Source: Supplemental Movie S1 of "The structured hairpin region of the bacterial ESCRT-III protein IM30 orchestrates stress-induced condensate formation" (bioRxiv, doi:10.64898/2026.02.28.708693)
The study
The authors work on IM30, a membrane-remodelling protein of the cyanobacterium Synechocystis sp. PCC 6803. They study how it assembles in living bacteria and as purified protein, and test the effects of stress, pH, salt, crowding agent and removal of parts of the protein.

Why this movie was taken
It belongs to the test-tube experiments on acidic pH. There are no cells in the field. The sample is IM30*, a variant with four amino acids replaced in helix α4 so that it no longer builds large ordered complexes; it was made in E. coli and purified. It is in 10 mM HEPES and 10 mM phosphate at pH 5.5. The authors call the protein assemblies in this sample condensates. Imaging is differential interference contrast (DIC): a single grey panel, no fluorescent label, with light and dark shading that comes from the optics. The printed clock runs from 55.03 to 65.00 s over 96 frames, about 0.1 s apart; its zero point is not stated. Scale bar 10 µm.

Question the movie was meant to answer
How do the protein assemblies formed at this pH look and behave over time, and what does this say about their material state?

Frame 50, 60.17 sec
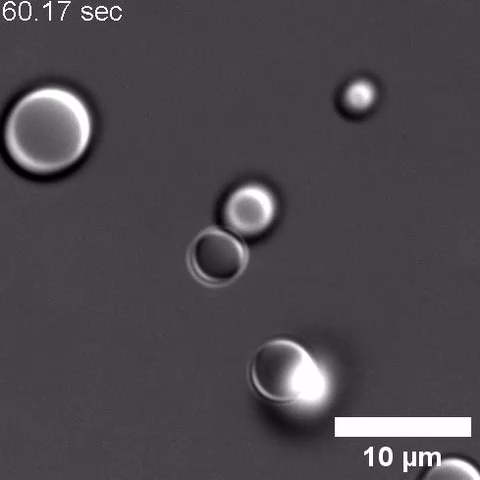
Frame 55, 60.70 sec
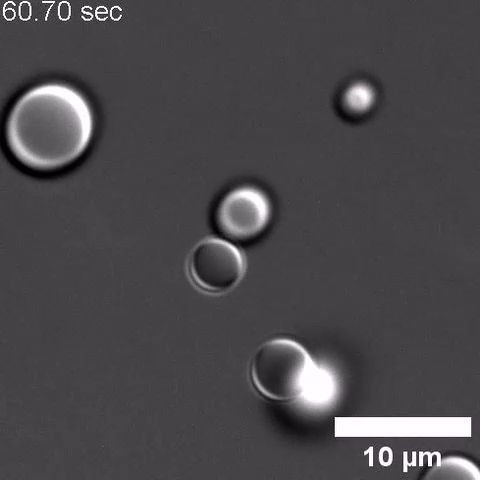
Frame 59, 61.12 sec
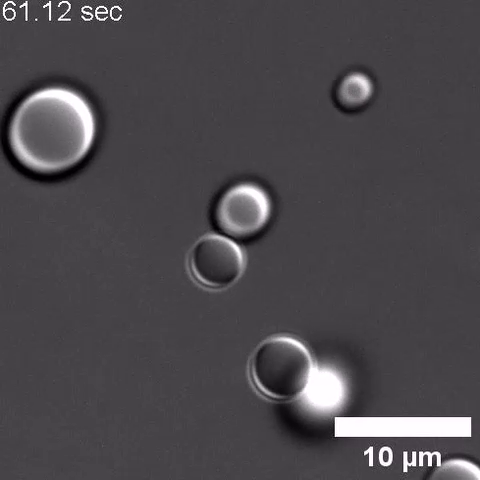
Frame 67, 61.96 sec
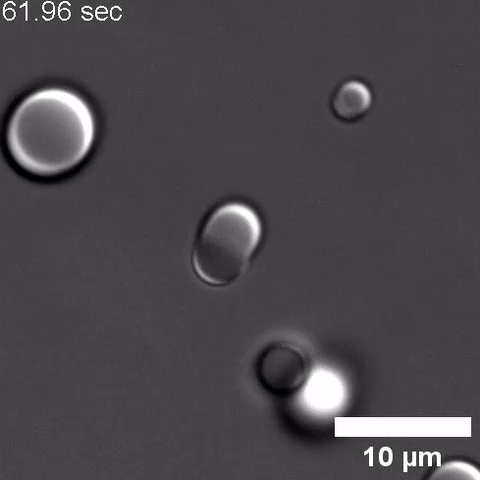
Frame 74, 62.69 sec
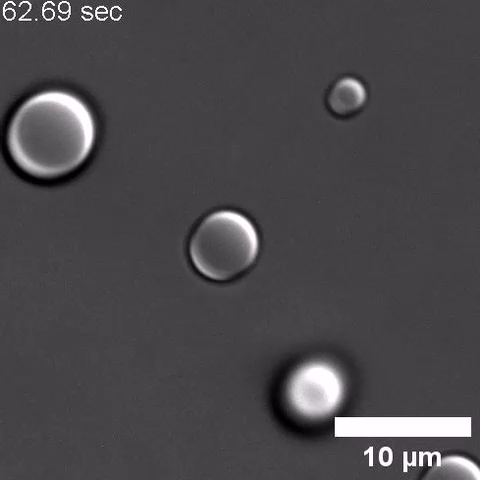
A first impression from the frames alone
A condensate vanishes in place within about 1.3 s and may have wetted the glass rather than left focus. Seen: from about 61.0 s the lower drop gains a double rim, then a narrowing dark core inside a spreading faint halo. It loses contrast without moving sideways and is gone by 62.38 s. It never reappears. The central and smallest drops also turn dark with a double rim, but they stay clearly visible, so this drop went further than any other. Known: diffusion and gentle settling of a drop this size are slow, probably about a micrometre in this time. A liquid drop touching a wettable surface spreads at a rate set by viscosity and surface tension. Inference: the rounding time of the central fusion (about 0.25 s) implies that such spreading could finish within a second, leaving a thin film with almost no DIC contrast. A halo that widens as the core fades fits both spreading and defocus. Wetting would be a third material property in this movie, besides flow and rounding, and would be relevant to a membrane-binding protein. My notes favoured exit from focus; I now rate wetting as a serious rival.

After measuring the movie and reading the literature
A protein drop vanishes, perhaps spreading on glass
One of seven liquid protein drops loses all its contrast in about 1.2 seconds without moving sideways, which fits sudden spreading on the chamber glass somewhat better than sinking out of focus; the authors already report that these drops wet glass, but not this event.

One drop of seven in this test-tube movie disappears, and I confirmed it. The drop, about 2 µm in radius, changes quickly from frame 58, stays in place, and has no clear contrast left by frames 70-72, about 1.2 s later. The other six persist, two of them by fusing. The loss is seen; its cause is not.

The tests that would decide it are missing: there is no depth series, no label and no second movie. A search for a leftover film was inconclusive, because the neighbour's halo and background drift cover the signal. So I compared the fade with simulated DIC images of an intact drop sinking below focus and of a drop collapsing on a surface.

At first the two differ modestly. The rim darkens from -12 to -62 grey levels while the centre brightens from -12 to +6. Collapse produces that pairing and a sinking sphere does not, yet in overall fit the sphere is close behind (15% unexplained against 8-11%). The late part separates them better. The contrast vanishes within a few frames, whereas a sphere sinking at up to 1 µm per frame should show a strongly dark centre on the way, and leaves 69-93% of that part unexplained; collapse leaves 19-25%. With no speed limit the sphere needs a jump of more than 10 µm in 0.1 s.

This evidence has limits. When I ran the same fit on the small drop, which really does move through focus, the correct model won only narrowly (37% against 40-43% unexplained). The optics are assumed. The dark rim moves inward, which plain spreading does not predict; draining into a film already on the glass fits slightly better, but not decisively. I put contact with the lower glass or a film on it at about 70%, exit from focus at about 22%, and merging with the bright neighbour at about 6%. The neighbour does shift toward the site, but no neck is seen and its growth is small.

The biology is not new. The preprint states that these condensates often wet the glass, shows it at the same pH in Figure S8, and uses it as evidence of fluidity. The group's earlier paper (PMC13351666) shows IM30* partly wetting glass with salt and PEG. Wetting is therefore not an unreported third property. What remains is one possible live event and its time scale, which Figure 8F crops out. It says nothing about membranes. Labelled drops in z-stacks or TIRF, on bare and passivated glass, would settle it.

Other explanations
(A) Intact sphere leaving focus, about 22%. 
For: early frames resemble defocus; sphere early fit 15% unexplained; the fit control is weak; no film seen. 
Against: the late fade is too fast and the expected dark stage is missing. Settling (about 1 µm/s or less) and diffusion (about 0.5 µm rms in 1.3 s) are slow by textbook estimate (inference). Neighbours do not shift together, so a stage jump is unlikely. The bright survivor needs about 5 s to go from faint blur to a compact bright disc (by eye). 
(B) Coalescence into the bright survivor, about 6%. 
For: they overlap in projection; the survivor's disc moves about 6-10 px (0.4-0.7 µm) toward the site after f68 and grows from 22.6 to 24.0 px by f74. 
Against: the lost drop stays in place, no neck is seen, and equal volumes should give about 26% growth. The central fusion looks different (aspect 1.27 to 1.09, f67-74). Defocus prevents a true size test. 
(C) Dissolution, about 1%: 6 of 6 neighbours persist. 
(D) Editing or compression artefact, below 1%: steady background, change spread over about 12 frames.

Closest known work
Nearest: the source preprint (opened), same protein, pH and method; wetting reported as an end state in a still image, without time course. 
PMC13351666 (opened): same group, Biophys J 2026; IM30* condensates at pH 7.6 with NaCl/PEG "partially wet the bottom glass surface", Fig. 4C, after prolonged incubation. Same phenomenon, different buffer, no kinetics. 
PMC10586374 (opened in part): condensates with ultralow surface tension wet and spread over microscope slides in general. 
PMC11919390 (contact angles) and PMC8514506 (fusion dynamics): search openings only. 
Left as new: only the possible live event and its time of about 1.2 s, in one drop.

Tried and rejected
- Residual film by subtraction: inconclusive. 
- First fit with free nuisance terms did not separate sphere from cap (SSE 584933 against 569958, both about 12% of the total). Separation needed a restricted halo term and a limit on vertical speed. 
- Sphere at 0.5 µm/frame in a check was trapped at -3 µm by a coarse grid; redone with a finer grid in a check. 
- Control fit on the small drop: weak preference for the correct model, 37% against 40-43%; its late frames even slightly prefer the collapsing shapes (0.32-0.33 against 0.34). 
- Drain-into-film shape, added on the recheck: best fit but by a small margin. 
- Condenser NA 0.8 gives a worse best fit for the collapsing shapes (24%). 
- Central dark drop as a focus control: tracking disturbed by its partner.

